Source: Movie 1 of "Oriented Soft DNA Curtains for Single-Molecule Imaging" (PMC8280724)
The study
The authors print narrow protein lines on PEG-coated glass and use them to hold arrays of aligned lambda DNA molecules (48.5 kb) for single-molecule imaging of DNA-interacting proteins. It is a cell-free assay with purified components in a flowcell.

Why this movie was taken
It is a test of the platform with a DNA-interacting protein. Each DNA is attached by its biotin end to a traptavidin line and by its digoxigenin end to the neighbouring antibody-coated line, so it stays stretched without flow. S. pyogenes Cas9, carrying guide RNA for one site about 31 kb from the biotin end, was injected at 0.2 nM in Mg2+-free buffer to avoid DNA cleavage. Single-channel TIRF, 635 nm excitation: bright spots report ATTO647N, carried on an oligonucleotide hybridised to the guide RNA. DNA is stained with SYTOX green, imaged in a separate 488 nm channel. Exposure 100 ms, 150 s in total; many frames in this file are repeats. No scale bar; the line spacing is not stated for this master.

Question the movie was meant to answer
Where do labelled Cas9 complexes appear in the field, and how long does each stay?

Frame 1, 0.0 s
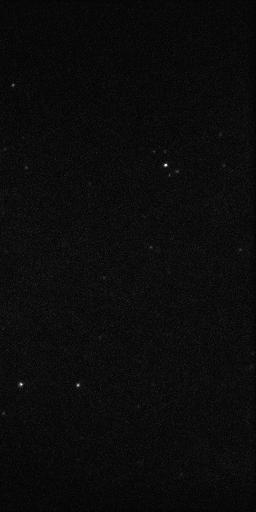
The system is a cell-free target search: Cas9 loaded with guide RNA looks for one matching sequence on lambda DNA held stretched between two protein lines. From other work, Cas9 finds its target mainly by diffusing through solution and sampling DNA briefly at PAM motifs, with no sliding resolved on DNA curtains (PMC10210056). Where the adjacent sequence matches the guide, the RNA pairs with one strand and opens an R-loop, which can hold the enzyme for minutes (PMC5027287). Without Mg2+, Cas9 still binds its target stably but its nuclease domains cannot cut (PMC5547770). The target lies about 64% of the way from the biotin end, so specific binding should favour that position on each molecule, while brief sampling could occur elsewhere.

At this moment few labelled complexes are held near the surface. ATTO647N marks one strong spot with four faint neighbours, two strong spots farther down, a weaker one near the upper edge, and scattered faint ones. Complexes diffusing freely would smear out over a 100 ms exposure, so the compact spots are probably retained, at least briefly. They form no obvious row at a shared target position. Because the DNA is not visible in this channel, and the dye reports the guide RNA rather than Cas9 itself, target binding, sampling and sticking to glass or protein lines cannot yet be separated. Dwell time is the next evidence.

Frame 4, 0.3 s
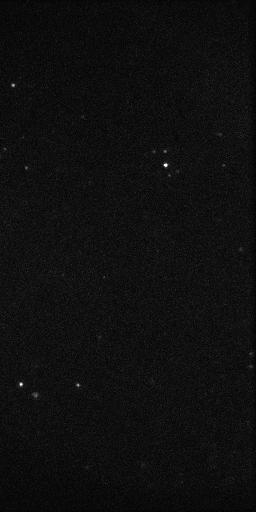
Most of the labelled complexes stay held over this interval, while a few others come and go. The strong spot and its four faint neighbours keep their positions, as do the two strong spots farther down and the one near the upper edge, so these complexes were not caught merely in passing. A hold of 0.3 s is still too short to separate R-loop binding from sticking to the surface, and none of these complexes visibly slides.

One new complex appears beside the lower strong pair. Its spot is dimmer and broader than theirs, as expected if it is loosely held, moving, or slightly above the surface where TIRF excitation is weaker. A faint spot in mid-field has disappeared, probably through release after a brief contact, though dye blinking would look the same. The faint neighbours change brightness unevenly, one up and another down; with so few photons this need not mean binding or loss.

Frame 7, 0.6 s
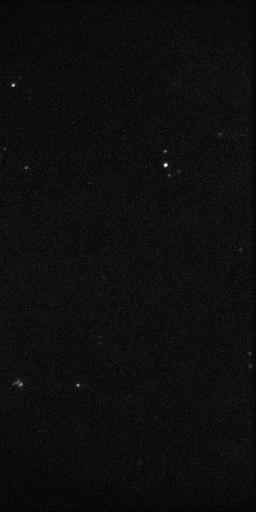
One of the two strongly held complexes farther down now appears to be breaking loose. At 0.3 s its ATTO647N signal was one compact spot. Now a dimmer remnant sits at the same place, with an irregular smear reaching away to one side. A complex that left its site partway through the 100 ms exposure would leave this pattern. Alternatively, the broad complex seen beside it at 0.3 s, which has now gone from its place, may have wandered across while the held dye dimmed. Either way, that brief neighbour was probably mobile, not bound to a sequence.

The other lower complex, the strong central one and the one near the upper edge have not moved, so their hold extends to about 0.6 s. One faint neighbour of the central complex has vanished, through release or blinking, and another looks slightly displaced, perhaps jiggling on a flexible tether, though its signal is too weak to be sure.

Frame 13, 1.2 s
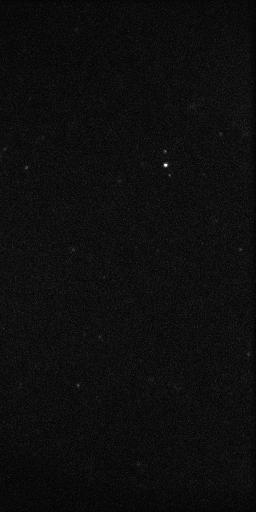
Two of the strongly held complexes lose their signal in this interval, so their observed holds end at about a second. The one near the upper edge keeps full brightness to about 0.8 s, then vanishes by 1.1 s without visible sliding. That fits abrupt dissociation, but bleaching or blinking of ATTO647N would look the same. The smeared complex farther down shrinks to a weaker compact spot before it too disappears, so my earlier reading of it breaking loose at 0.6 s was premature: something stayed at that site a little longer.

Its lower neighbour dims but stays in place, perhaps by losing one of several dyes or shifting in the evanescent field. The central complex persists beyond 1.1 s with two faint neighbours; the fainter one to its side is gone. A few weak spots appear in mid-field, probably new brief contacts. As these holds began before the movie, they are minimum times, and none yet proves R-loop binding.

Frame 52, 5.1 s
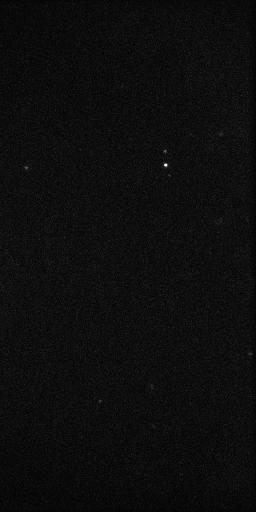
The complexes held near the surface are separating into short and long stays. The strong central complex remains fixed and about equally bright through 5.1 s, its two faint neighbours persist with flicker, and a weak complex at the far side of the field also stays put. Such stable retention is what an R-loop would give, but a complex stuck to glass or a protein line would look the same. The central signal, far brighter than the rest, may come from several dyes, such as a small cluster, rather than one Cas9.

Others end sooner. The lower spot, probably the dimmed survivor of the earlier strong pair, lasts to 2.5 s and is gone by 3.2 s; one near the field edge goes between 3.2 and 3.8 s. A complex that arrives by 1.8 s in the upper field is lost by 3.2 s, a stay of roughly 1–2 s, which suits non-target or surface contact, unless its dye bleached. Other arrivals near 4.4 and 5.1 s are too recent or brief to classify, and no target row emerges.

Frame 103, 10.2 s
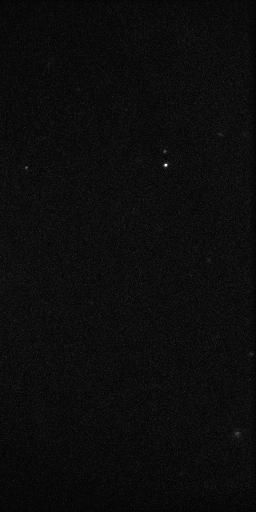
The labelled complexes are mostly making brief visits, while a small set stays held for ten seconds. The strong central complex, its upper faint neighbour and the weak one at the far side all remain in place through 10.2 s. These holds fit R-loop binding or irreversible sticking equally well, and a few fixed positions cannot define a target row.

The other faint neighbour of the central complex is lost just after 6.0 s, through release or bleaching. Two weak complexes toward the opposite edge vary in brightness but never disappear, so they are retained, and a dim frame there is not proof of release. Above the far-side complex, a faint site that was occupied from about 0.9 to 3.9 s is dark until 7.5 s and then lit again at the same place to 10.2 s. A retained complex whose dye went dark, or a second complex binding there, would look alike.

The weak arrivals in the lower field at 5.1 s are gone by 6.0 s. A broad double smear near the lower edge shifts within 0.3 s at about 7.6 s and is absent at 8.5 s. Another diffuse spot is present nearby, not at the same place, by 10.2 s. These are loose or mobile visitors, perhaps one particle, rather than a bound complex.

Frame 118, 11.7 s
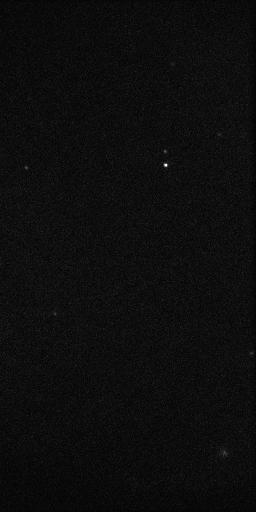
The retained complexes keep their hold while loosely associated ones wander past. The central complex, its upper neighbour and the weak one at the far side stay fixed to 11.7 s; the last dims at 11.4 s and recovers, again more like flicker than release.

The diffuse signal near the lower edge shifts between 10.2 and 10.4 s, is missing at 10.7 and 11.0 s, then appears displaced at 11.4 s and moves in a different direction by 11.7 s. One slow particle drifting in and out of the evanescent field would explain this. The changing direction argues against one-dimensional sliding along taut DNA. A single free Cas9 should blur away, so this is probably an aggregate or complexes on a loose DNA end.

A faint mid-field complex is lost by 11.0 s. Another in the lower field shifts slightly before vanishing by 11.7 s, consistent with brief, loose contact. Two faint new arrivals at 11.7 s cannot be classified yet.

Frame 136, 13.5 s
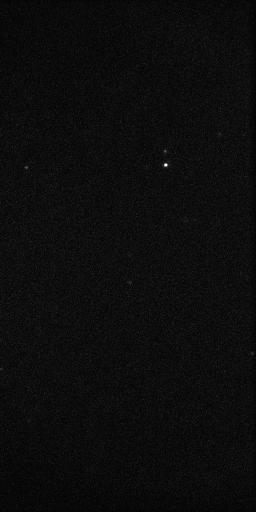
The search continues as brief contacts around a stable retained set, and mid-field contacts now recur at two places. One complex, first seen at 12.0 s, stays at its position to 13.5 s, though faintly. From 12.6 to 13.2 s a brighter signal lies directly above it, and both are present together. They are therefore two complexes, not one hopping between sites.

The arrival near the upper edge stays until 12.6 s. At 12.9 s a similar signal sits directly below its place, for that moment only, and by 13.2 s it too is gone. This may be a hop, or loss of one complex and arrival of another; one step is not evidence of sliding. In both pairs the two positions differ along the same axis of the field, with almost no sideways offset, as contacts on a stretched DNA molecule would. Two pairs are too few to show where the DNA runs.

The diffuse particle near the lower edge is gone from 12.0 s, probably having left the evanescent field. The central complex, its upper neighbour and the far-side one persist to 13.5 s, still compatible with R-loops or sticking.

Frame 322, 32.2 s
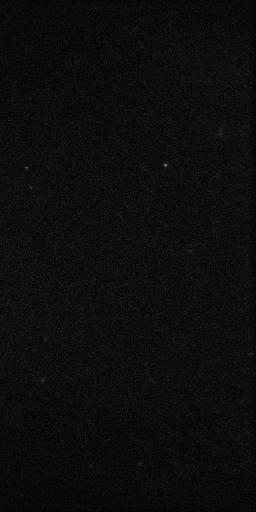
The long-held complexes are now losing ATTO647N signal one at a time, while a new one joins them. The central complex stays bright to about 26.4 s, loses roughly a third of its signal at once, and settles at about half by 28.5 s in the same place. This supports my earlier guess that it carried several dyes: some probably bleached, or members of a small cluster left. Something has still been retained there for at least 32 s. Its upper neighbour lasts to 21.6 s and is then lost in one step, an observed hold of nearly 22 s that either release or bleaching could have ended.

The far-side complex persists, and a second is clear close to it from 19.2 s, staying at one place to 32.2 s with a few dark moments. That stay of about 13 s suits R-loop binding better than brief sampling, although sticking remains possible. The faint site above the far-side complex lights for a third time, from about 17 to 22.5 s, and a lower-field complex holds its place from 13 to about 31 s with two gaps of a few seconds. Such gaps at unchanged positions suggest blinking dyes or rebinding at favoured, possibly sticky, spots. The weak complex near the upper opposite edge also persists, blurring at 32.2 s as if loosely tethered. Elsewhere most contacts are brief.

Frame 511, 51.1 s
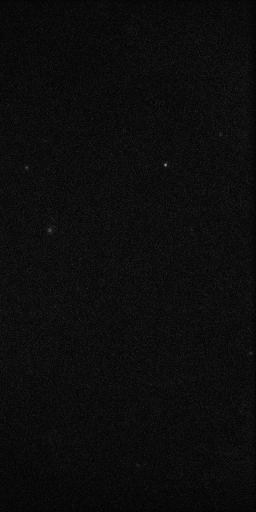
The brief contacts now begin to reveal the DNA itself. Those collected since the movie began line up one above another in straight, narrow files running from the upper toward the lower edge, and in no other direction. Separate complexes touching at different points of the same stretched molecules would produce this, so many brief visits are probably Cas9 sampling DNA rather than striking bare glass.

A few complexes stay held for tens of seconds. The central complex keeps its reduced brightness to 51.1 s, which fits a fixed number of remaining dyes. The weak complex near the upper opposite edge also persists, and one at the field border stays at one position, dimming only near 44.8 s. Of the far-side pair, the newer member is lost just after 33 s, through release or bleaching. The original stays fixed from the first frame, a hold of at least 51 s, compatible with an R-loop or sticking.

Near the lower edge, faint signal at 32.2 and 35.3 s returns close by at 44.8 and 51.1 s, as rebinding at a favoured spot or a complex on loose DNA would. Two contacts on files hold for about 3 s, at 46–49 s and 48–51 s. A broad arrival below the far-side complex changes place between 50.8 and 51.1 s, so it is mobile.

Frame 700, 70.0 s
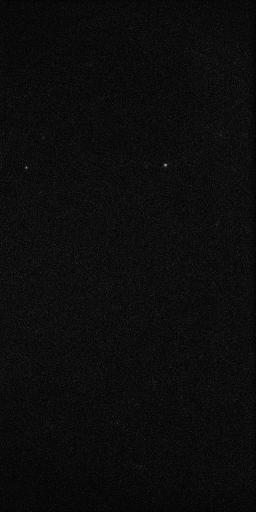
The complexes continue to divide into stable holds and short visits. The central complex and the far-side one stay fixed to 70.0 s. The central signal falls by about a quarter after 51 s and is back at its earlier level by 70 s, so this was a fluctuation and not a lost dye. Holds of over a minute make brief PAM sampling unlikely, but R-loop binding and sticking still look the same. The upper opposite-edge complex also persists with unchanged brightness. A weak complex lights at 62.5 s above the far-side one, at the same site that was occupied three times before 23 s, and stays to 70.0 s. Repeated use of one place suggests a sticky spot or a complex whose dye has long dark periods.

The broad arrival of 51.1 s wanders and is gone within about a second, then a similar but brighter one lies some distance away at 54–57 s, perhaps the same mobile particle. A compact complex in mid-field appears at 67.0 s and is lost after 68.5 s, a complete stay of about 1.5 s.

Two faint signals, in the lower field and near the lower edge, keep returning at slightly shifted positions, scattering far more than the held complexes do. This fits complexes on loosely tethered DNA, though repeated rebinding remains possible.

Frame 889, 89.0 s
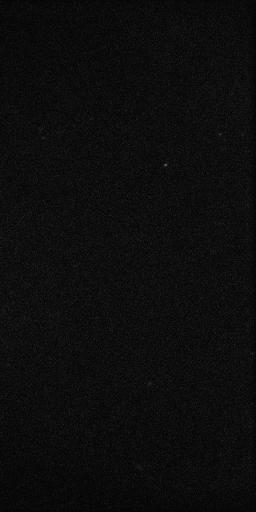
The longest-held complexes are losing ATTO647N signal in steps. The central complex halves its brightness at about 74.7 s, then stays roughly steady in the same place to 89.0 s. A second lasting drop strengthens the case that it carried several dyes, with another bleaching or one cluster member leaving. Something has still been held there for at least 89 s. The far-side complex goes in a single step just after 70.0 s, ending a hold of 70 s. Dissociation or bleaching could explain that loss, so it measures a minimum binding time.

The weak complex above it stays at its place through 89.0 s, and from about 80 s a second weak complex is held close beside it. The ones at the upper opposite edge and field border also remain, and both lie along files of brief contacts, so they may be on DNA. The central and far-side complexes sit on no such file, which makes sticking to the surface the likelier reading for them.

The two wandering signals lower down also return, still consistent with loose tethers. A broad signal beside the central complex at 79.6 s falls where diffuse signal keeps recurring, so it is probably another loose DNA rather than a new visitor. A brighter complex near the lower edge at 82.7 s is a brief visitor.

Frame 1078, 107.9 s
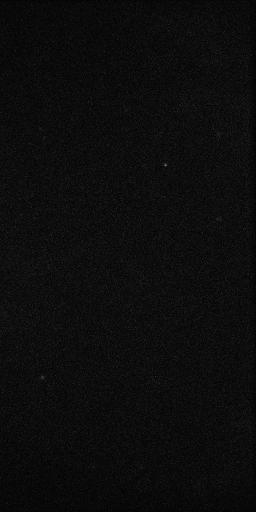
The search goes on around a shrinking core, and several brief contacts now fall at a similar level across the field. A bright compact complex is held from 98.0 to 99.2 s, and another far to its side is bright at 101.6–101.9 s, where a weaker contact had lasted since about 97 s. Both lie at nearly the same height, and the diffuse, wandering signal below the upper opposite-edge complex shares it. Several files of contacts start or end at this level. It is therefore more likely a protein line, where DNA ends are anchored and Cas9 can stick, than a shared target position. Stays of about 1–4 s are also short for an R-loop, unless the dye bleached.

The central complex holds its brightness to 107.9 s, with no further step. The weak far-side complex that lit at 62.5 s is still there after 45 s, as is its companion. The field-border complex, held since the start, fades out at about 91 s, ending a hold of at least 90 s through release or bleaching. The upper opposite-edge complex stays in its place. A broad, loosely held visitor beside the weak far-side pair at 92.2 s is gone by the next frame compared.

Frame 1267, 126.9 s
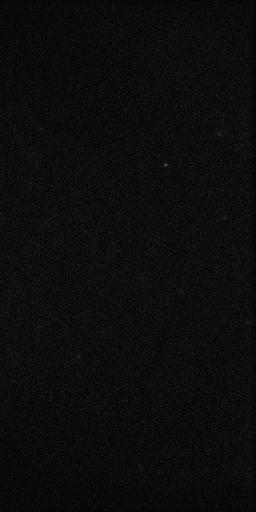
The search keeps the same split between stable holds and short contacts, and the levels across the field now look like the anchoring lines of the array. At the level noted last time, the contacts at 114.2 and 120.5 s include signal from the place where a diffuse signal has wandered since early in the movie. The contact near the lower edge, bright at 120.5 s with faint signal at 107.9 and 126.9 s, also comes from such a wandering site. These sites sit near the levels where files of contacts start or end, as DNA tethered by one end and coiled near its protein line would. They do not mark a target row. Most bright visitors last about a second or less, brief for an R-loop unless bleached.

The central complex dims at 111.0 s but recovers, so this was no bleaching step; its hold reaches 126.9 s. The upper opposite-edge complex stays in place. Of the weak far-side pair, the older member is lost at about 111 s after a hold of 48 s, and the younger remains, with a dark moment near 117 s. In the lower field a new complex arrives at 124.7 s on a file of contacts, part-way between two levels, and is still held at 126.9 s.

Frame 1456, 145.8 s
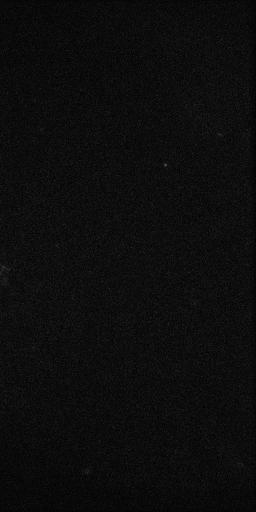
The system runs on as before, with a few complexes held and most contacts brief. The central complex stays in place to 145.8 s with no abrupt loss of ATTO647N signal, though it weakens slightly after about 139 s. Its hold is far too long for transient PAM sampling, and with no file of contacts through its position, sticking is likelier than an R-loop. The upper opposite-edge complex stays in place. The remaining weak far-side complex also holds its spot, with brief dark moments, for over a minute.

The lower-field complex that arrived at 124.7 s stays at one position, its brightness fluctuating strongly. It is too faint to see at moments such as 130.1 and 145.8 s, but it returns, so dim frames are not release. Because it lies on a file of DNA contacts and has lasted over 20 s, it is among the better candidates for an R-loop in this field. A bright complex on the far side holds from 134.1 to 138.0 s and is then lost, by release or bleaching.

The broad signal beside the central complex at 133.2 s comes from its usual wandering site, probably a loose DNA; those near the side edge at 142.7 and 145.8 s look mobile. Contacts at 136.3 and 139.5 s share a level that also carries a wandering site, so they probably mark a protein line.

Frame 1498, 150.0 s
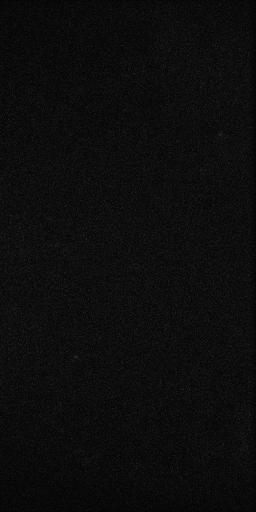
The longest-held bright complex finally loses its ATTO647N signal. The central complex is still compact at 146.4 s, gone by 146.7 s and absent to 150.0 s, with no visible sliding. After two earlier stepwise drops, bleaching of its last dye fits well, but dissociation or a long dark state would look the same. Its minimum hold is therefore about 146 s. The weak far-side complex also goes dark by 147.0 s. The weak complex near the upper opposite edge remains fixed, now the only one held from the first frame to the last.

In the lower field, the complex that arrived at 124.7 s is still held at 150.0 s, so its stay of 25 s is cut off by the end of the movie. A brighter neighbour appears at 147.6 s and lasts to 149.7 s, shifting slightly downward near 149.3 s before it vanishes, probably a loose contact, hop or replacement. Both lie on files of earlier contacts. At 148.6 s each shares its level with a fainter complex across the field. For the brighter one that level carries a wandering loose-DNA signal, so it is probably at a protein line. The longer-held one lies about two-thirds of the way between two lines, near where the target could fall, but one pair of spots at a shared level cannot establish a target row.

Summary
In this cell-free search, Cas9 diffuses through solution and, from other work, samples DNA briefly at PAM motifs (PMC10210056). A matching sequence can then hold it through an R-loop, and without Mg2+ it stays bound but does not cut (PMC5547770). The movie shows two kinds of behaviour. Most ATTO647N-labelled complexes visit for about a second or less, while a few stay fixed for tens of seconds. Over the movie the brief contacts line up in straight, narrow files, which outline the stretched DNA molecules. The brightest complex, in the upper-middle field, drops in brightness at 26–28 s, halves at about 74.7 s and disappears between 146.4 and 146.7 s. A far-side complex lasts 70 s and one at the field border about 91 s. A weak complex near the upper opposite edge stays in place to 150.0 s. Several diffuse signals wander about fixed places, probably complexes on DNA held at one end; a few brighter ones move freely, probably aggregates. No held complex visibly slides. Fewer complexes are visible at the end than at the start, although new visitors keep arriving at a roughly steady rate.

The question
The movie answers this partly. Many brief contacts fall on the files, so they are probably DNA sampling; others are scattered. Contacts that share levels across the field, as at 98–102 s, mostly lie where files start or end and where loose DNA wanders, so these levels are probably protein lines, not a target row. With one frame examined every 0.3 s, about 60% of visits appear in one frame only, about 85% last under roughly a second and about 6% last 3 s or more. The longest stays are about 70, 91, 146 and at least 150 s; those that began before the movie or ended after it are minimum times, and bleaching could mimic release. The 146 s and 70 s complexes lie on no file, which favours sticking. The 91 s and 150 s ones, and one held from 124.7 s to the end, lie on files and are better R-loop candidates.

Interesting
1. The three longest holds on files sit about 0.62–0.68 of the way between the levels bounding them, close to the target at 64%. Shorter holds on the same files also fall near 0.4, which one common DNA direction would not explain, and the sample is small. My confidence that these are on-target is low. SYTOX green images of the same field, line identity and a guide for another site would test it.

2. The brightest complex loses signal in at least three lasting steps while lying on no file. It is probably an aggregate of several labelled RNPs stuck to the surface. I am moderately sure; its early signal is saturated and may hide extra steps. Step counting on unsaturated raw data and varying laser power would separate bleaching from release.

3. Some signals return at slightly shifted positions throughout, scattering several times more than fixed complexes, and they sit at the levels of the lines. They probably report Cas9 on DNA held at one end. My confidence is moderate. Alternating SYTOX green imaging, with and without flow, would show whether they follow a loose molecule.

4. The number of visible complexes falls several-fold while visits continue at a similar rate. This points to bleaching or release of an initially bound set rather than depletion of Cas9 or loss of focus. My confidence is moderate. Intermittent illumination and DNA-free controls would separate bleaching from release.

